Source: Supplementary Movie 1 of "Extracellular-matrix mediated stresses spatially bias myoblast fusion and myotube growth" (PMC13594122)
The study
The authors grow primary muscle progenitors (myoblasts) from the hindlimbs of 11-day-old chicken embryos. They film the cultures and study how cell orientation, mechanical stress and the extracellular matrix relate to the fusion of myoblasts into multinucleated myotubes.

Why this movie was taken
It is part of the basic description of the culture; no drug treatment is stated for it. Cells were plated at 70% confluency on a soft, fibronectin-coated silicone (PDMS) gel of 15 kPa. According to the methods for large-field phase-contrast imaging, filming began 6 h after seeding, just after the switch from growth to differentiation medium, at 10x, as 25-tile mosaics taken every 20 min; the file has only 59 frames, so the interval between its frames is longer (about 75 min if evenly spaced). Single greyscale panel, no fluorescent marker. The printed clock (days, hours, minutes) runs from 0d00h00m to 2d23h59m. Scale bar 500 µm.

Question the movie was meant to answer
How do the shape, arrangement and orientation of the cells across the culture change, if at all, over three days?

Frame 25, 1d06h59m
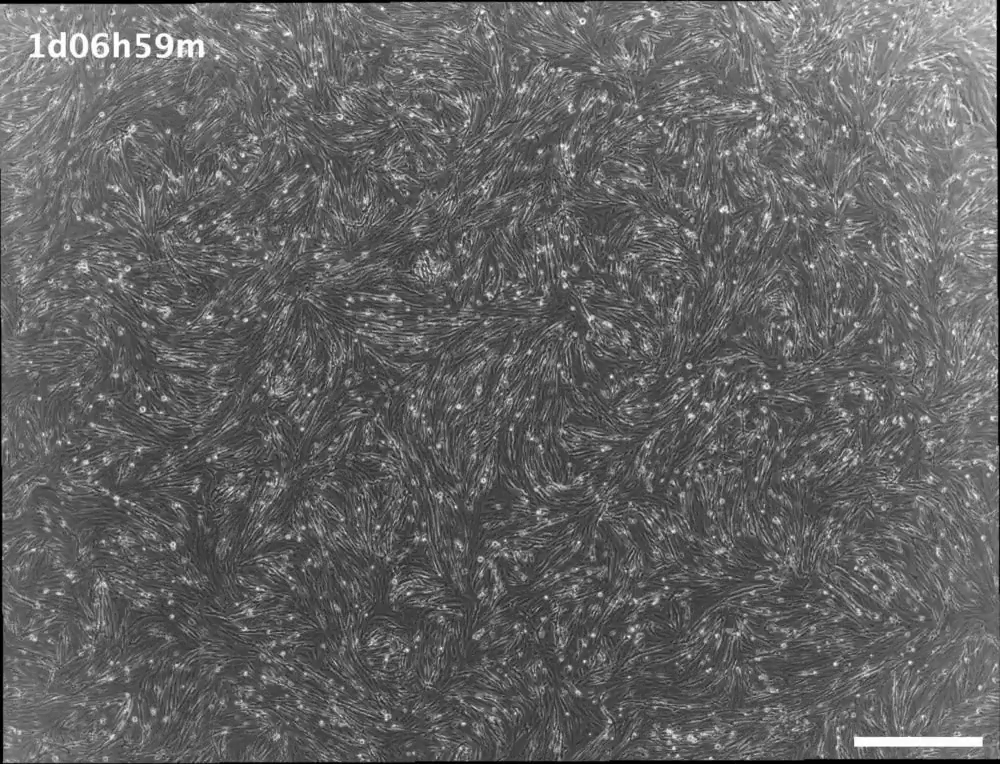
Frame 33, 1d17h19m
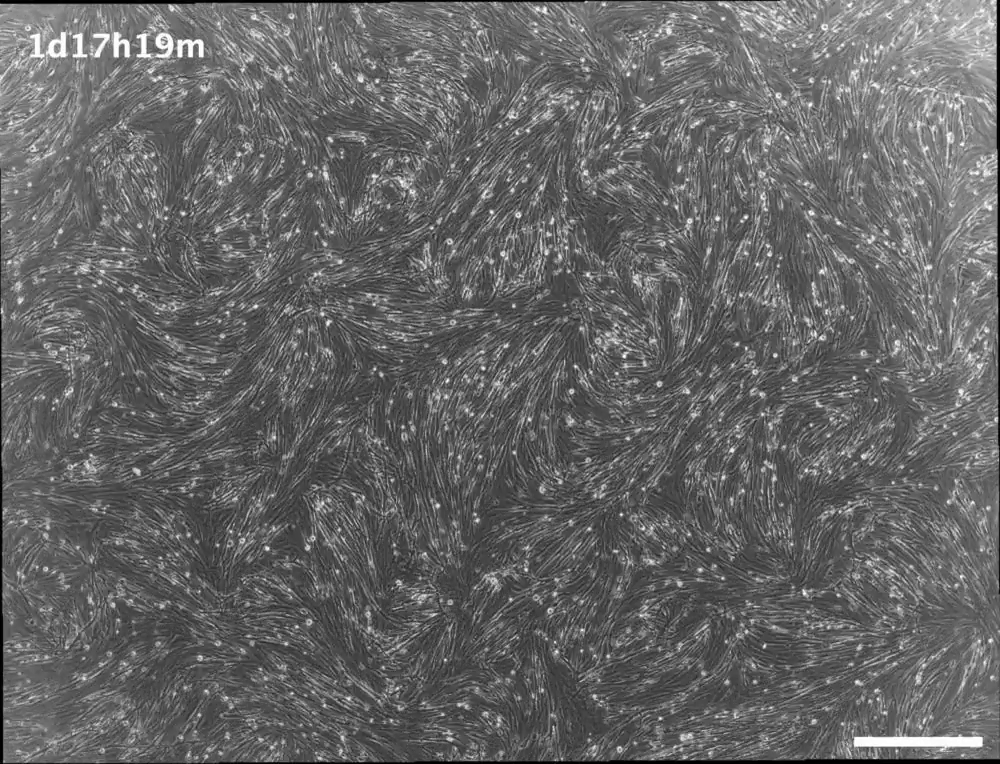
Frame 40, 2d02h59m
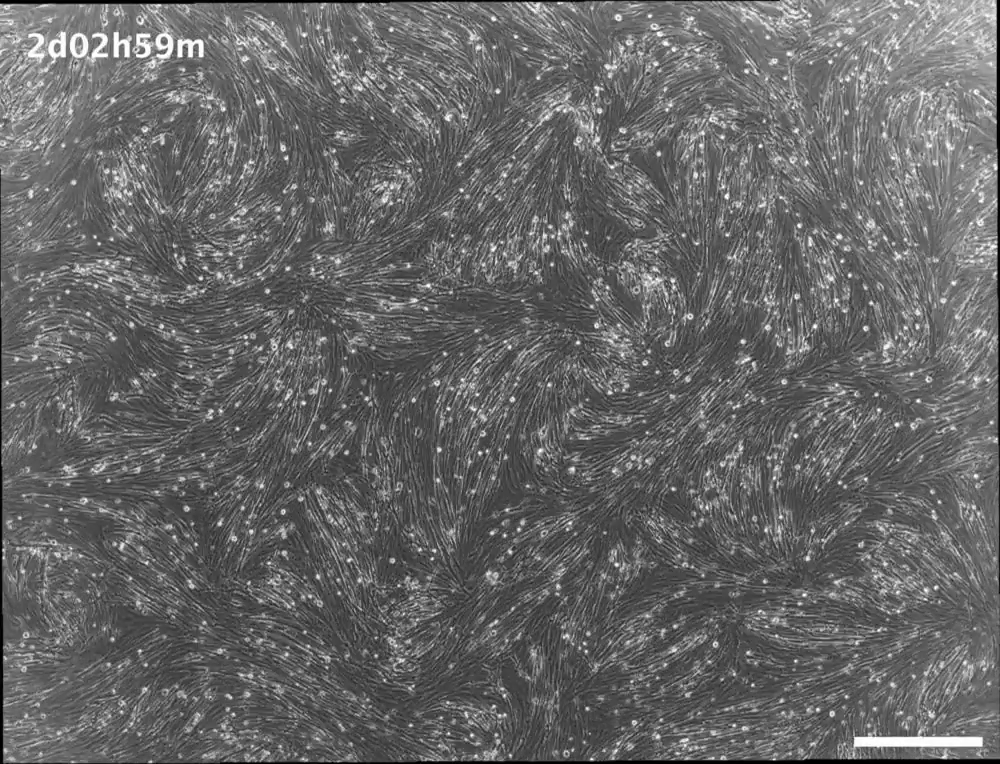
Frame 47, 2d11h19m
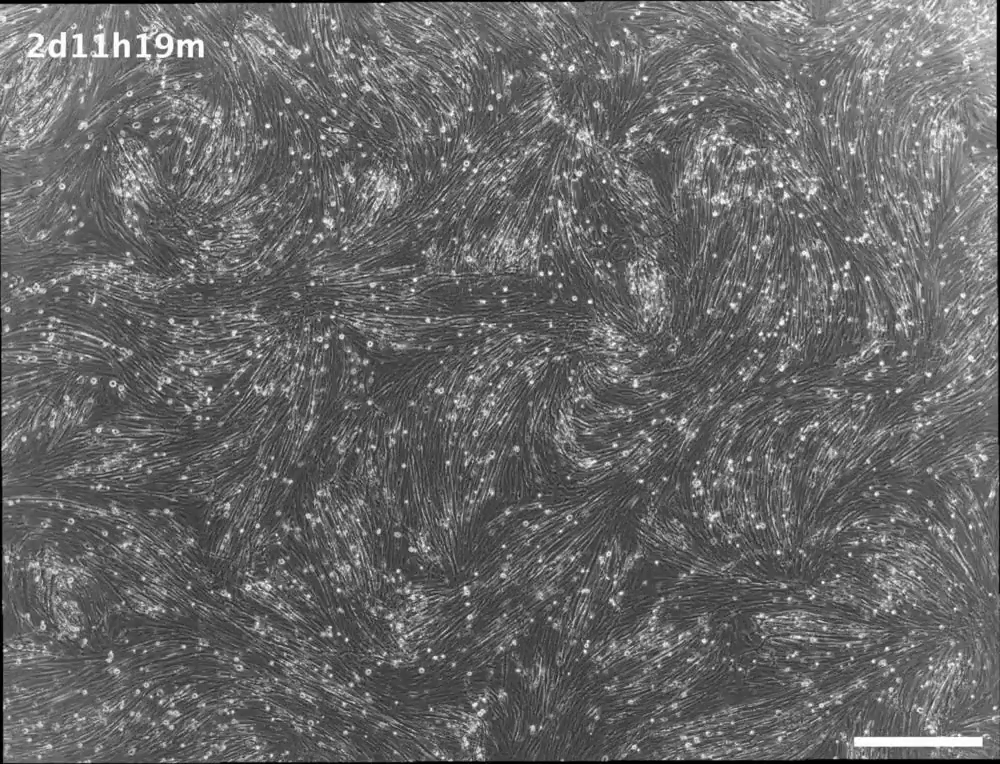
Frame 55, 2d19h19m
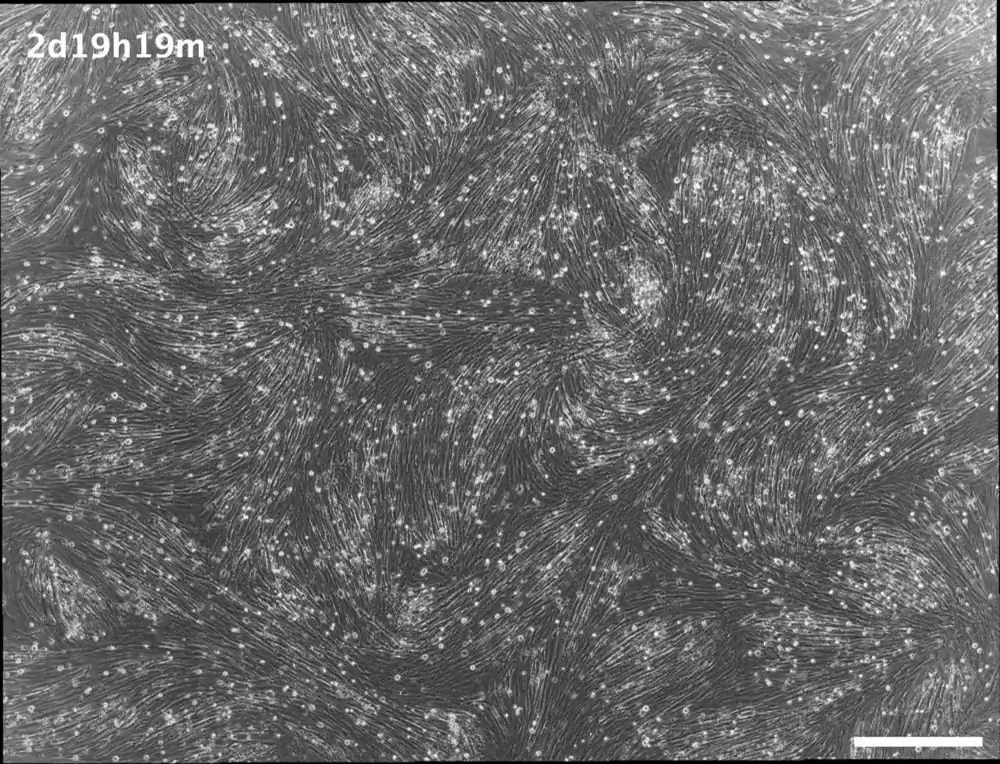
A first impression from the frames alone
A focus held for about a day opens into a separating comet-shaped/three-armed pair while the rest of the sheet is losing defects. Seen: files converge on one point from about 0d18h-1d02h until about 1d20h-1d22h, then the files below bend into an arch that draws away. Earlier notes put the comet-to-three-armed separation at about 85 µm at 1d17h, 200 µm at 1d22h and 265 µm at 2d03h, so separation slows from roughly 23 to 13 µm/h. Known: opposite defects attract elastically in a passive nematic, while contractile activity can drive a comet toward its tail. Inference: the focus was a tightly bound, near-zero-charge pair that unbound when local traction exceeded the elastic or matrix hold. Late unbinding in an annealing sheet suggests a change in activity or anchoring.

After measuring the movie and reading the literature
Late in culture, one defect pair pulls apart
In one film of a muscle-cell sheet that was losing its alignment faults, one closely spaced pair of opposite faults opened at about 39 hours, spread to roughly 0.35 mm and stayed apart to the end, with the comet-shaped fault retreating tail-first; what drove it was not tested.

What could not be tested comes first: there is no traction, matrix image or timed drug for this field, and no second usable large field. The cause is therefore inferred, from one event in one movie.

Chick myoblasts align into files; where file directions clash there are comets (+1/2) and three-armed points (-1/2). Most cancel as the sheet matures: 74 in frame 30, 22 in frame 58. Against that trend one pair opened. Seen: the cores carry opposite charge and sum to zero in 5 of 5 frames tested. They are 32 µm apart at 38.7 h, 105 µm at 41.3 h, 190 µm at 46.3 h and 259 µm at 51.7 h, then stay about 280-410 µm apart. It was the only close pair to pass 260 µm: 1 of 23 at one smoothing scale, 1 of 10 at another.

The history needs correcting. The site carried net comet charge until about 29 h and was neutral only from about 31 to 39 h. Even then a pair flickered, once 166 µm apart. Whether the comet is new or old is unsettled.

The likeliest account is ordinary. The comet moved tail-first, as about 40 of 53 comets in this sheet tend to and as the paper reports. Its partner lay at its head. In this movie 12 of 17 head-side pairs separated, our pair among them, against 7 of 31 tail-side pairs (p = 0.001); at coarser smoothing it was 8 of 10 against 4 of 9 (p = 0.07), not significant. Movie 2 shows a tail-side pair annihilating.

Several measurements go the other way. Cell flow over short intervals was weak at the core and at times upward below it. The files ahead of the comet rotated, as turning in place by neighbouring domains would give. Movies 3 and 4 showed no tail-first drift, though both are poor material for this test. The comet also moved about five times faster than the average drift. A sheet-wide change of activity at the onset was not seen, though drift rose later; a local change remains possible.

The paper says nucleation is outnumbered by annihilation; the text and supplementary figures I examined (1, 4, 11) show no separating pair, and the main figures could not be viewed. The nearest paper opened, on C2C12 cells, reports no new defects after confluence. What is left as new is one documented late separation that stalls. Counting late pair openings in the original 20-min mosaics of several cultures, with traction and fibronectin, would decide it.

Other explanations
1. Files reoriented by neighbouring domains (horizontal files from the left; another +1/2 about 300 µm right) rather than self-propulsion: about 25%. For: director rotation and weak or upward cell flow. Against: direction fits the sheet-wide bias.
2. Old comet that never annihilated and only later parted from a nearby -1/2, or independent cores: about 10% as sole account of the opening. For: 12 px link back to frame 22. Against: neutral charge at frames 25-31.
3. Local rise in contractility or matrix release: cannot be told; could act together with any of these.
4. Cells entering a second perpendicular layer at the focus: not excluded by one phase plane; none identified.
5. Detection or smoothing artefact: about 2%. Against: three scales, over 30 h, visible by eye.

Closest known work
Nearest opened: PMC10019763, Crisscross multilayering of cell sheets (passages). Same: contractile myoblasts (C2C12), tail-first +1/2 (about 20 µm/h), annihilation, stationary survivors (<10 µm/h). Differs: it states no creation of new defects after confluence; here a neutral spot opens into a lasting pair.
PMC13594122 (source, opened): same tail-first motion, rarer nucleation; shows annihilation as the outcome.
PMC9929493, PMC8791053 (abstracts only): theory of +1/2 self-propulsion. PMC6180060 (abstract only): growth-driven ±1/2 pair production in bacteria.
Activity-driven unbinding is established theory (established knowledge; original papers not retrieved).
Left as new: one documented late head-side separation in chick myoblasts that then stalls.

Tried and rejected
Drift or repeated frames: none. 'Focus held for a day': rejected. PIV as proof of cell carriage: failed, partly contrary. Tail-first drift in Movies 3 and 4: not found, with weak detection. Repeat of an opening from <130 to >200 µm: none of 6 pairs in Movie 4; 3 of 43 in Movie 3, not credible at coherence 0.1. In Movie 1 the same criterion gives one other pair at 12 px and two at 16 px, none beyond 222 µm; ours is missing from the 16 px list because its linked track starts at 166 µm.

